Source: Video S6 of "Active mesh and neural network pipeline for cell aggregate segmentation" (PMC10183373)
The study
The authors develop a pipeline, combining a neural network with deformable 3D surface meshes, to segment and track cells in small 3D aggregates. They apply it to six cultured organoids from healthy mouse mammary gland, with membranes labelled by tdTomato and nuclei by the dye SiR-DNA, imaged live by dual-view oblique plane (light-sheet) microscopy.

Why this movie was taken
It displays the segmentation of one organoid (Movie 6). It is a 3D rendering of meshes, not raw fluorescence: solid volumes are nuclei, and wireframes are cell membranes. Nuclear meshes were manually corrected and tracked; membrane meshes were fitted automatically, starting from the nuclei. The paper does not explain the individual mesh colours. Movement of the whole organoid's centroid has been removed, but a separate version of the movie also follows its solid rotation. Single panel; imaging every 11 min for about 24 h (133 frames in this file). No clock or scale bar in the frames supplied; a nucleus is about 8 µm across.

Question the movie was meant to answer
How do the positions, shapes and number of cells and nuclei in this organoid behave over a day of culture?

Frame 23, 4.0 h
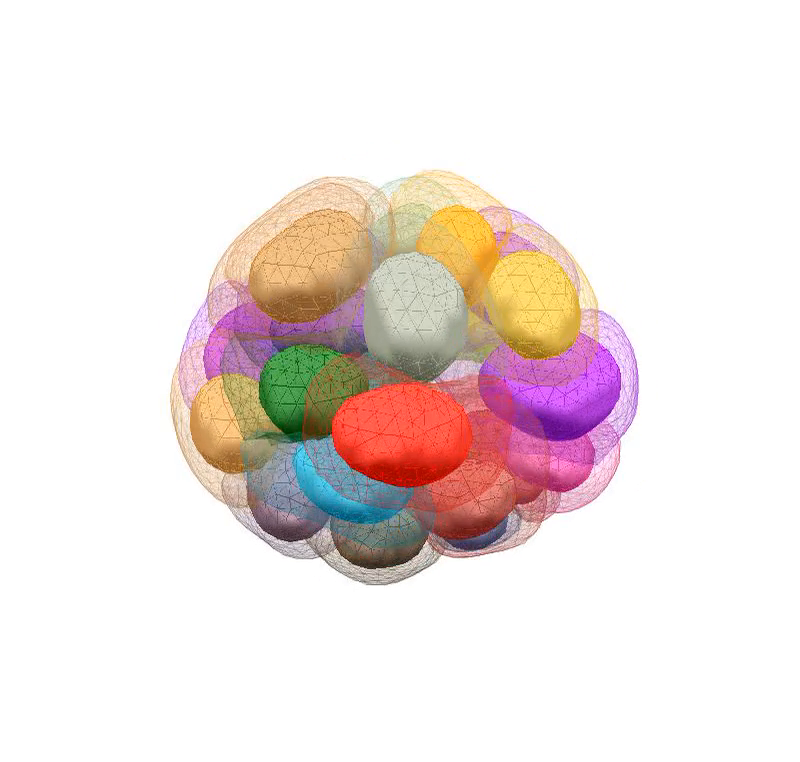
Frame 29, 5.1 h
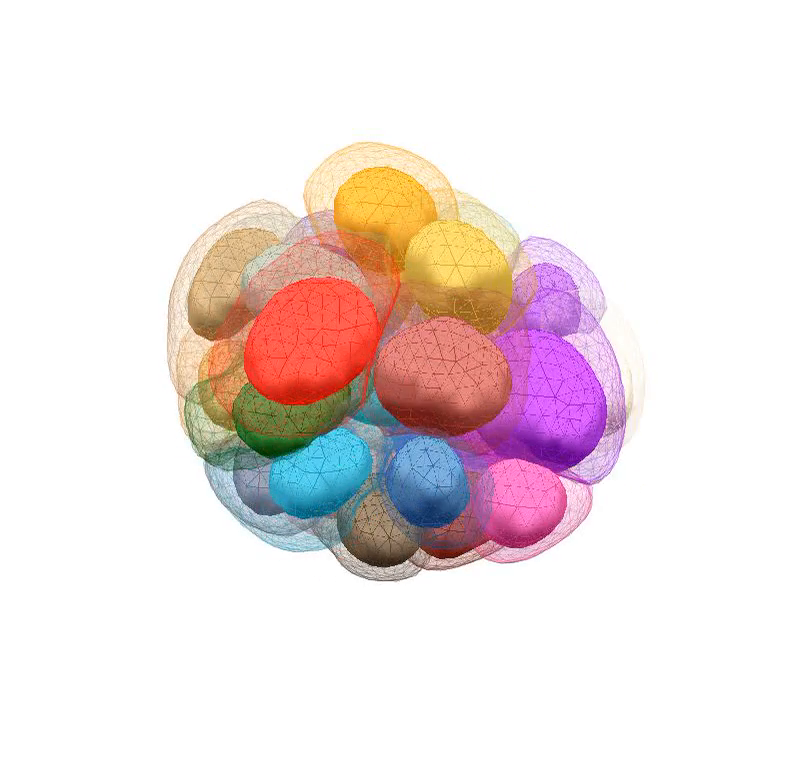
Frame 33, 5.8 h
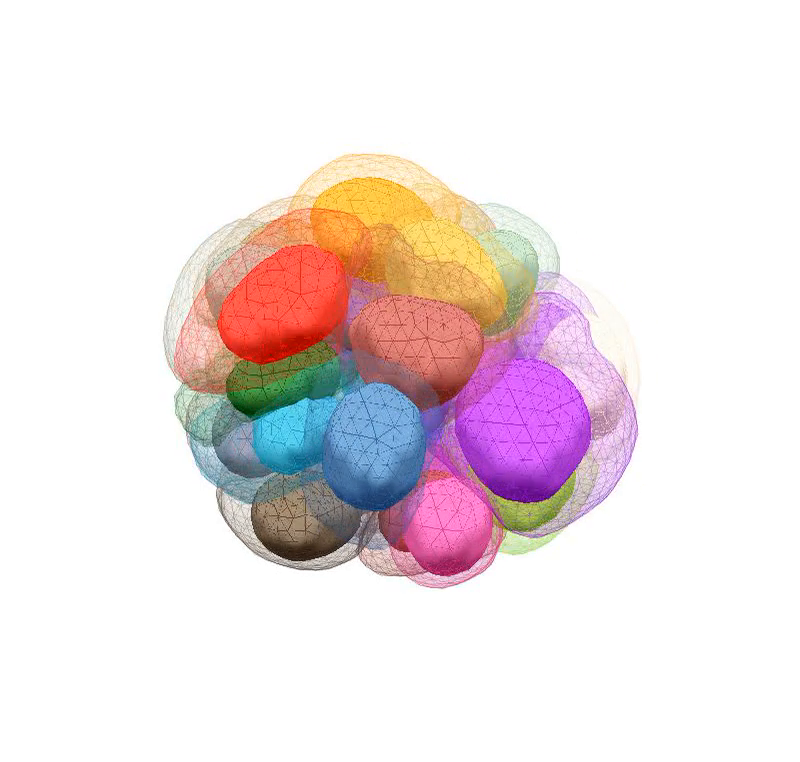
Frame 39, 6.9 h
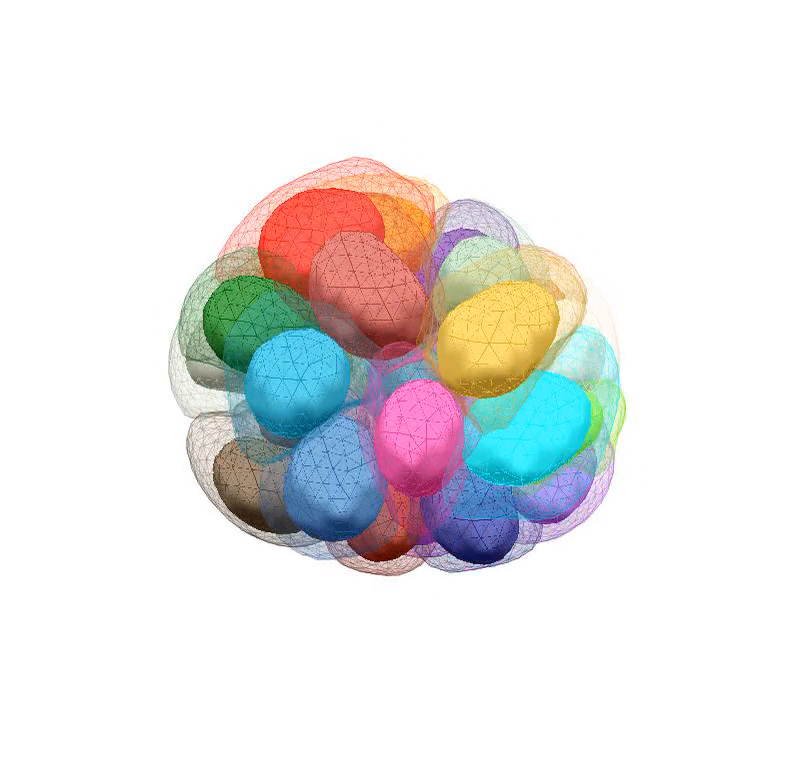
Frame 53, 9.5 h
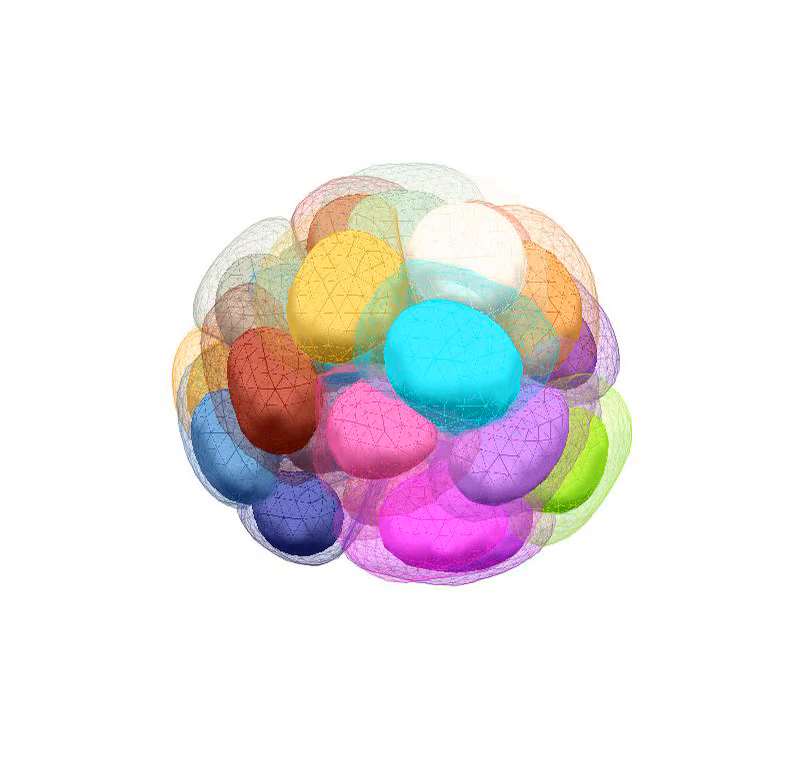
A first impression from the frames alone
A neighbour cell moves into the place vacated by the probable division, so the division may trigger the first clear neighbour exchange. Seen: at 5.8 h the large purple nucleus lies to the right of blue and above pink. At 6.0 h it is gone, the smaller cyan nucleus lies off to the right, and a gap opens between blue and cyan. By 6.7 h the pink nucleus has risen into that gap, narrowed, with its cell boundary reaching ahead of it toward salmon while blue sinks. The notes treat the division and the exchange separately, but they share place and time: the exchange fills the division site within about 40 min. Established: mitotic rounding and cytokinesis remodel junctions, and divisions can fluidise epithelia. Inference: the division locally loosened contacts and let pink wedge in, possibly between the sisters.

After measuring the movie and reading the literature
Neighbours swap after a division, but also without
In one small mouse mammary organoid, neighbouring cells changed places around one cell that had just divided, but comparable swaps happened when nothing was dividing, so the division is not shown to be the trigger.

First, what is missing: whether the division caused the swap could not be tested properly. That needs 3D contacts and many divisions; only rendered surfaces and one closely measured division were available, and the one control that could be run came out against a trigger.

The event itself is real. At frame 34 (about 6 h) the large purple nucleus is replaced by a cyan one, and a navy nucleus appears at the same moment beside it. The paper's own count for this organoid rises from 28 to 29 at that time, so this is a division, with navy the probable sister.

The cells around it then rearrange. After lifting nuclei onto a sphere and removing the best rigid rotation, blue departs from bulk motion by up to 26 degrees and pink by up to 14, against 1-5 and 5-8 just before. Blue and salmon part (35 to 68 degrees) while pink closes on salmon and sky. Rotation alone does not explain that.

Details differ from the first report. The gap was not empty: navy lay in it, deeper, and pink slid over it. Yellow was the first neighbour to appear in the upper part of the vacated site, one frame later. Pink's approach to sky was under way from frame 28. Nor was this the first exchange: grey and violet swap at frames 15-20, and grey, green and mauve rearrange elsewhere at about frames 28-40.

Without division, similar things happen. The count is flat after 6 h, yet in frames 56-78 19% of measurements exceed 12 degrees, the same as in frames 28-45, and a lime cell crosses at 29 degrees. The never-dividing Movie 4 gives 8-16% and visible swaps. Against my reading, the tight window around the division reaches 28%, above every control block; it was chosen after looking and rests on few nuclei, so a local boost remains possible.

In 2 of 2 divisions followed, neighbours later lie between the sisters in projection: navy in Movie 2 within about an hour, pink and magenta here after about 3-4 h. Both were picked for visibility. Such parting is established in intestinal organoids, and exchange after most divisions is reported there. In the passages and figures read, the source paper plots cell number, speed and one earlier sister pair, but no exchanges.

Verdict: a real exchange beside a real division, in tissue that exchanges anyway; causation untested, ordinary in kind.

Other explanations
1. Division-coupled exchange (daughters settle, neighbours insert). About 20% as main cause. FOR: timing and place; 28% in the tight window; Movie 2 case. AGAINST: comparable exchange without division; pink-sky trend starts earlier.
2. View or depth effect of rotation. About 5%. FOR: the front turns about 7-20 deg per 3 frames and new cells come into view from below. AGAINST: blue and sky residuals of 20-26 deg after rotation is removed.
3. Mesh or tracking error around mitosis. About 5% for the whole event. FOR: authors report nuclear segmentation failing in mitosis and membrane meshes were not corrected; the cyan membrane at frame 34 keeps roughly the mother's outline, then yellow abruptly takes part of that area. AGAINST: nuclei were manually corrected, colours persist for hours, count is stable. The wireframe 'reaching ahead' of pink could still be distorted by this.

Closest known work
Nearest: PMC12324399 (opened by passages): in intestinal organoids about 73% of 33 divisions are followed by basal neighbour exchange, about 9% with daughter separation, with inhibitor tests. Same: exchange beside a division. Different: columnar gut tissue, many divisions, causal tests.
PMC5702049 (opened by passages): intestinal organoids; about 30% of sisters become separated by a neighbour, mostly interphase cells. Same pattern on the hour scale; different tissue.
PMC6023609 (opened by passages): neighbours insert between daughters in elongated epithelia, while in low-aspect-ratio tissue daughters stay together; no mammary case appeared in the passages retrieved.
PMC10903482 (abstract only): collective migration and persistent rotation in human mammary organoids.
Left as new: only that sisters are parted by neighbours in 2 followed divisions of compact mouse mammary organoids; not a new mechanism.

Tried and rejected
Rotation alone: rejected by rigid-fit residuals. 'First clear exchange': rejected by earlier swaps. Pink wedging between the sisters within 40 min: not supported, since navy emerges next to cyan and below pink at frames 39-43 and separation comes later. mmc12 as a fixed view of the site: failed, the site is not on its front face. Contact graphs: impossible from rendered frames. Angles near the silhouette edge and partly hidden nuclei (yellow before frame 35) are unreliable. The 28% in frames 33-42 goes against the favoured reading and was not tested statistically. The earlier division of this organoid (about 0.6 h) was not analysed.

